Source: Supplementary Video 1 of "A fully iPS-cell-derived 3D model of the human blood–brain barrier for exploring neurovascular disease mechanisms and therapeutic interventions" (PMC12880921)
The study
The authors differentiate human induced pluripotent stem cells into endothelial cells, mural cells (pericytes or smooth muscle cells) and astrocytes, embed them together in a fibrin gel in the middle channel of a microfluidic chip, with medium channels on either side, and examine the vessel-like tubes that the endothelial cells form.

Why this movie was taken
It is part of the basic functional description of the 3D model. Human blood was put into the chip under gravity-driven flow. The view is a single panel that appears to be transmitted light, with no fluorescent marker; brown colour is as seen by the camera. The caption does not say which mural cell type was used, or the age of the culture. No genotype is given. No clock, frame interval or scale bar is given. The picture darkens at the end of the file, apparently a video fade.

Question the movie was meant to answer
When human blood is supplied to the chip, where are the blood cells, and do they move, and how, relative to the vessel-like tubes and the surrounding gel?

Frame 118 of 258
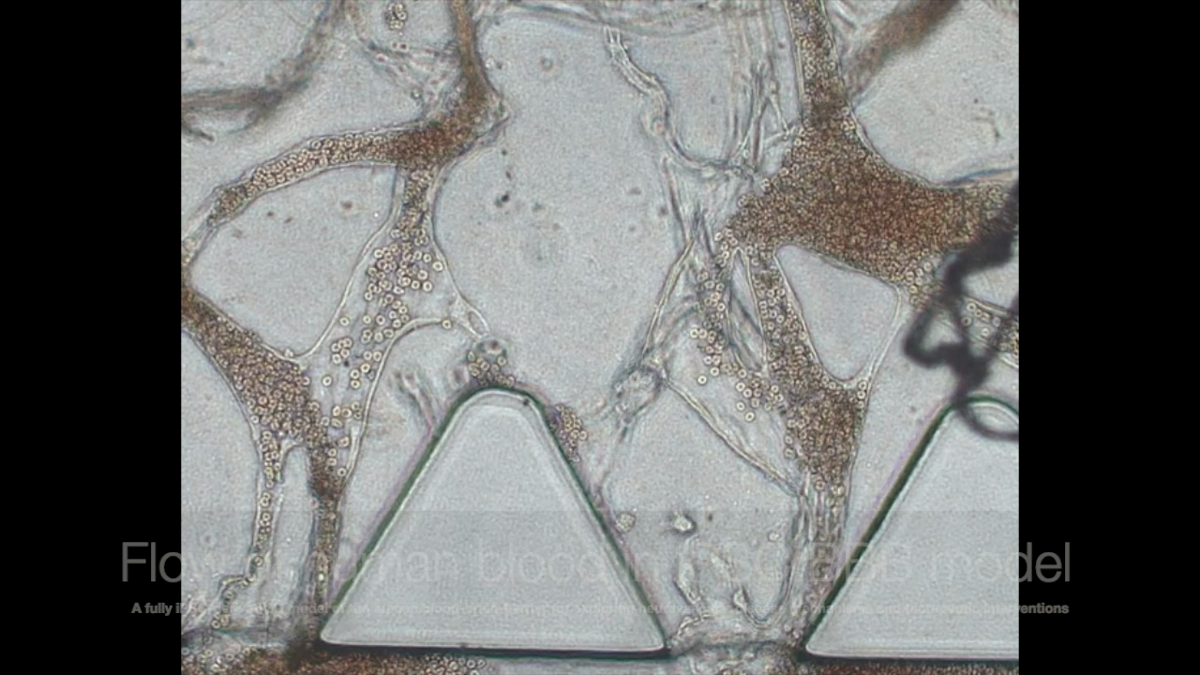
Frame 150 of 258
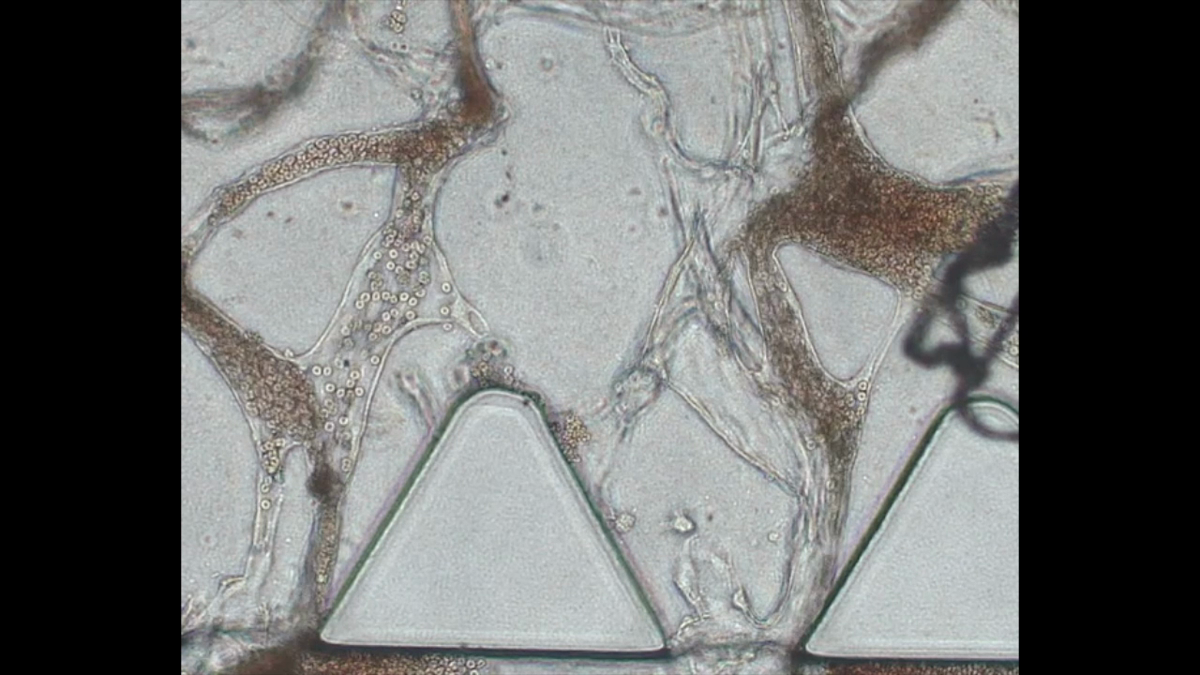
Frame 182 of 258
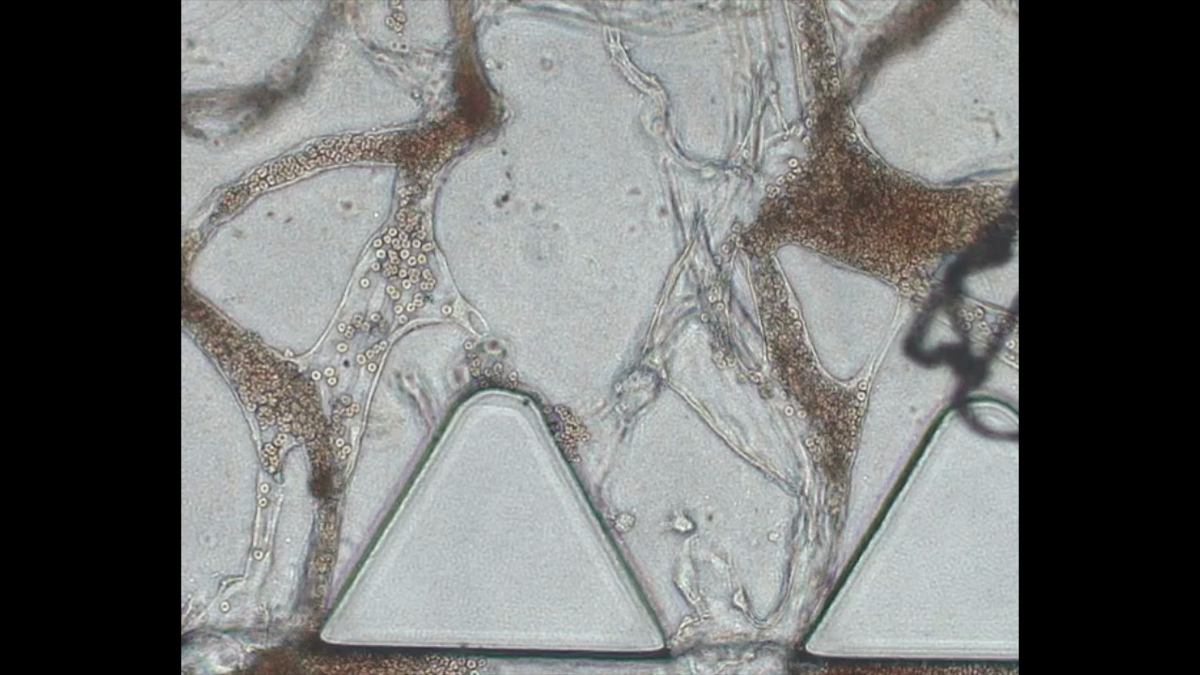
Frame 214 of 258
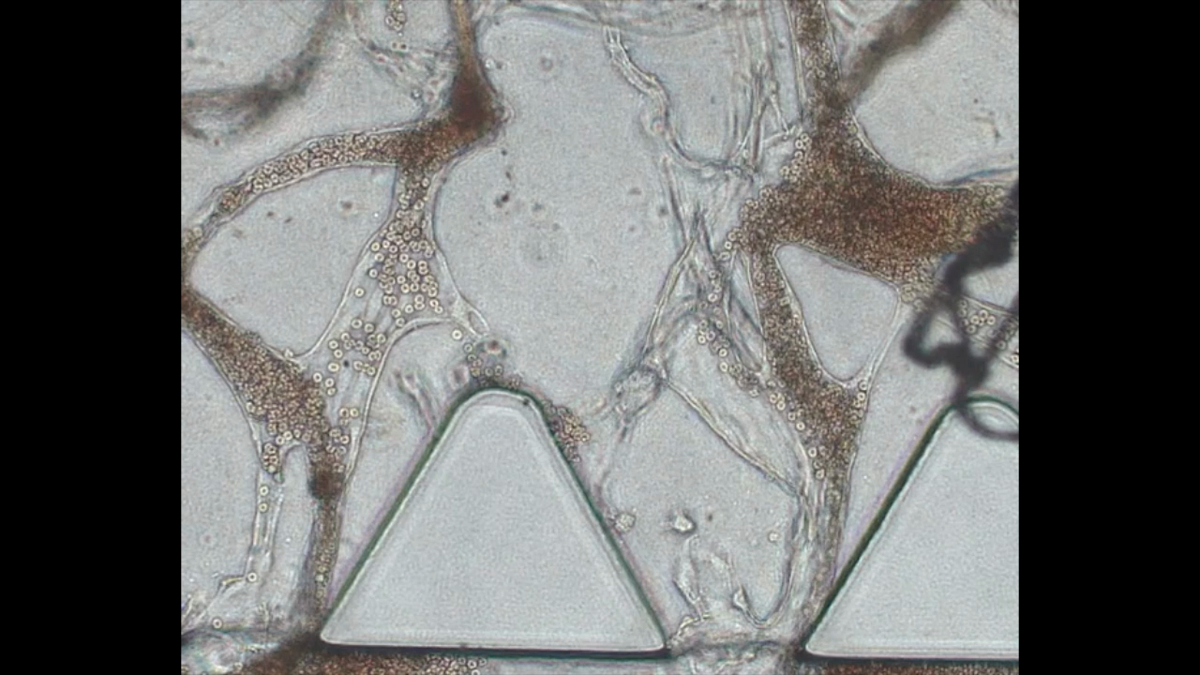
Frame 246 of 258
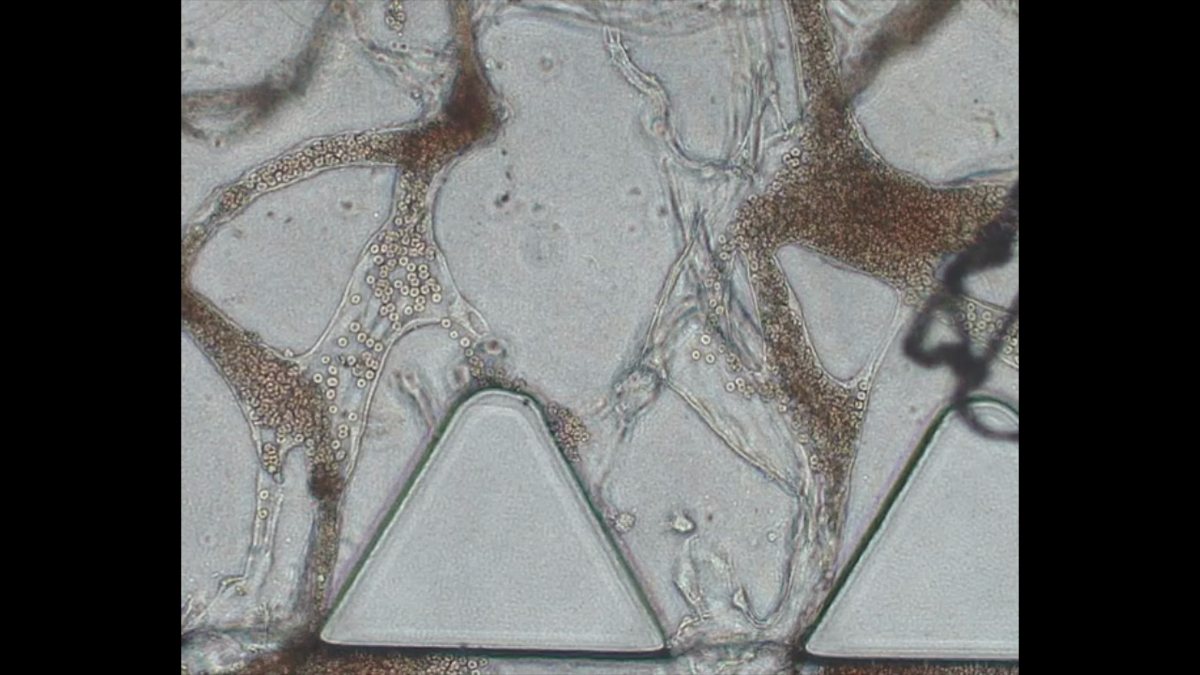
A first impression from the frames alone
Red cells leave the network one by one at a single fixed point, possibly the unfinished tip of an endothelial sprout. Seen: a red cell lies across the lower wall line by frame 118. Several pass it during the surge, and by frames 214-246 a single file runs outside the slender cell to the post. Cells keep round outlines and always use the same route, and almost no other gel gains cells. Inference: a fixed cell-sized opening is more likely than passage through or between tight endothelial cells. The tapering shape and the slender cell at its end would also suit a sprout whose lumen has opened but not closed at its tip, or a thin, barely visible new lumen. In other systems, sprout tips and new junctions are known weak points of a vessel wall. The surge may have widened an opening that already existed, because one cell was crossing before it.

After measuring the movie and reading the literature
Red cells slip into a pocket beside post
In one film of a lab-grown human vessel network fed with blood, eight red cells crossed a vessel edge at the same spot and followed one narrow route to a packed pocket against a post; whether this is a leak or a thin dead-end vessel cannot be told.

What cannot be tested comes first: nothing in this movie or paper stains, sections or perfuses dextran at this spot, so the lining of the route is unknown. Everything here is one site in one movie.

The observation is real. A red cell inside the sparse segment overlies the lower wall at frames 111-117 and is beyond it by 119-130, before the surge at 130-131. At a fixed gate I count 8 completed crossings, about 2 of them blurred by the surge, and a ninth cell straddling the line. All 8 go outward along the same route. The claim that cells stay round holds for 4 of 8; one turns streak-like afterwards and 3 are too blurred to judge.

The first account stops too early. The route, about one cell wide, passes the first cluster, rounds the post apex and enters a packed cluster on the right flank. Cells at its far end hardly move and none is seen to travel further. Both clusters held cells in the earliest frames, so the route is older than the recording. Absorbance rises at the flank by about 2-3 cells, with controls flat. That is fewer than 8, so a simple filling account is not proved.

The passage looks passive. Motion in the apex pocket tracks the lumen (0.90, best shifted control 0.46), more weakly in slow flow (0.74 against 0.58). The surge moved gel features up to 0.75 px while the post stayed still.

I favour, at about 55%, an existing opening leading to an unlined space by the post. Across the empty file, the gel side shows no line where known walls give clear dips, and the wall edge fades at the crossing. Against this, thin walls may be invisible, and Fig. 2c shows endothelium lying against a post. A thin lined blind branch gets about 30%, an open sprout tip about 10%.

The paper says blood perfuses 'without leakage' and cites this video. Its only blood figure, 2g, shows another view, and Figs 3-5 and Extended Data Fig. 10 show no blood. If the pocket is unlined, that phrase needs a local exception; if it is a blind vessel, it does not. The nearest paper opened, PMC7787972, describes dextran-tight seals at device openings. What is left as new is only the direct view of 8 red cells using one route to a post pocket. In my judgement, interface leaks and dead-end branches are ordinary in such chips, so the interest is modest.

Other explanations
1. Thin lined blind branch or new lumen along the post, about 30%. For: constant width, endothelium against a post in Fig. 2c. Against: no outer wall line on the gel side.

2. Open tip of an unfinished sprout, about 10%. For: tapering wall and slender cell at the exit. Against: nothing identifies that cell as a tip cell; same images fit explanation 1 or the best explanation.

3. A separate vessel above or below in another plane, about 4%. For: single projection, and cells change focus near the post. Against: the same cells are followed from inside the sparse segment over the line.

4. Squeezing through or between tight endothelial cells, about 1%. Against: one site, and 4 of 8 cells stay round. The blurred ones cannot test it.

5. Surge rupture as origin: rejected, 1 crossing came before. Widening by the surge is untested: 7 of 8 crossings came at or after the surge, which faster flow alone could give.

6. Drift or video artefact: rejected; post shift <=0.05 px.

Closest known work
Nearest opened: PMC7787972 (passages), fibrin-chip networks whose endothelium seals openings to the channels, tested with 70-kDa dextran and described as without obvious nonphysiological leakage. Same: integrity at the network-device interface. Differs: dextran, no red cells, no post pocket, and a seal rather than a leak.

PMC13650788 (opened, passages): closely similar BBB fibrin chip with side-channel monolayer and pressure head; no red-cell exit in passages read.
PMC5556097 (opened, passages): BBB network opening between posts, dextran only.
PMC6944695 (opened, passages): pericyte/fibroblast networks; no such leak in the matched passages.
Not opened (search openings only): PMC8876009, PMC11841990, PMC4737874, PMC3898355; general relatives.

Left as new: only the direct view of 8 red cells using one single-file route to a post pocket. Ten searches found no paper showing it; that is not proof of absence.

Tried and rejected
Surge as origin (1 of 8 precedes it). Drift or splice (post fixed, gel recoils). Red-cell mass balance (flank gain 2-3 cells against 8 crossings; came out against a simple filling account). Drainage past the flank pocket: no moving cells on the kymograph, though a rounded object near (613,520) shows local variance and a small shift at the surge (patch shift 0.15 px). Second exits: none clear on the before/after map, not systematically counted; a lone cell at (775,535) stays put. Lined-wall test on the empty file: no gel-side line, with known walls as positive control, but thin walls may be missed. Motion correlation falls to 0.74 in slow flow, against 0.58 for the best time shift, so it is weaker there. Video 2 as a control: no blood.

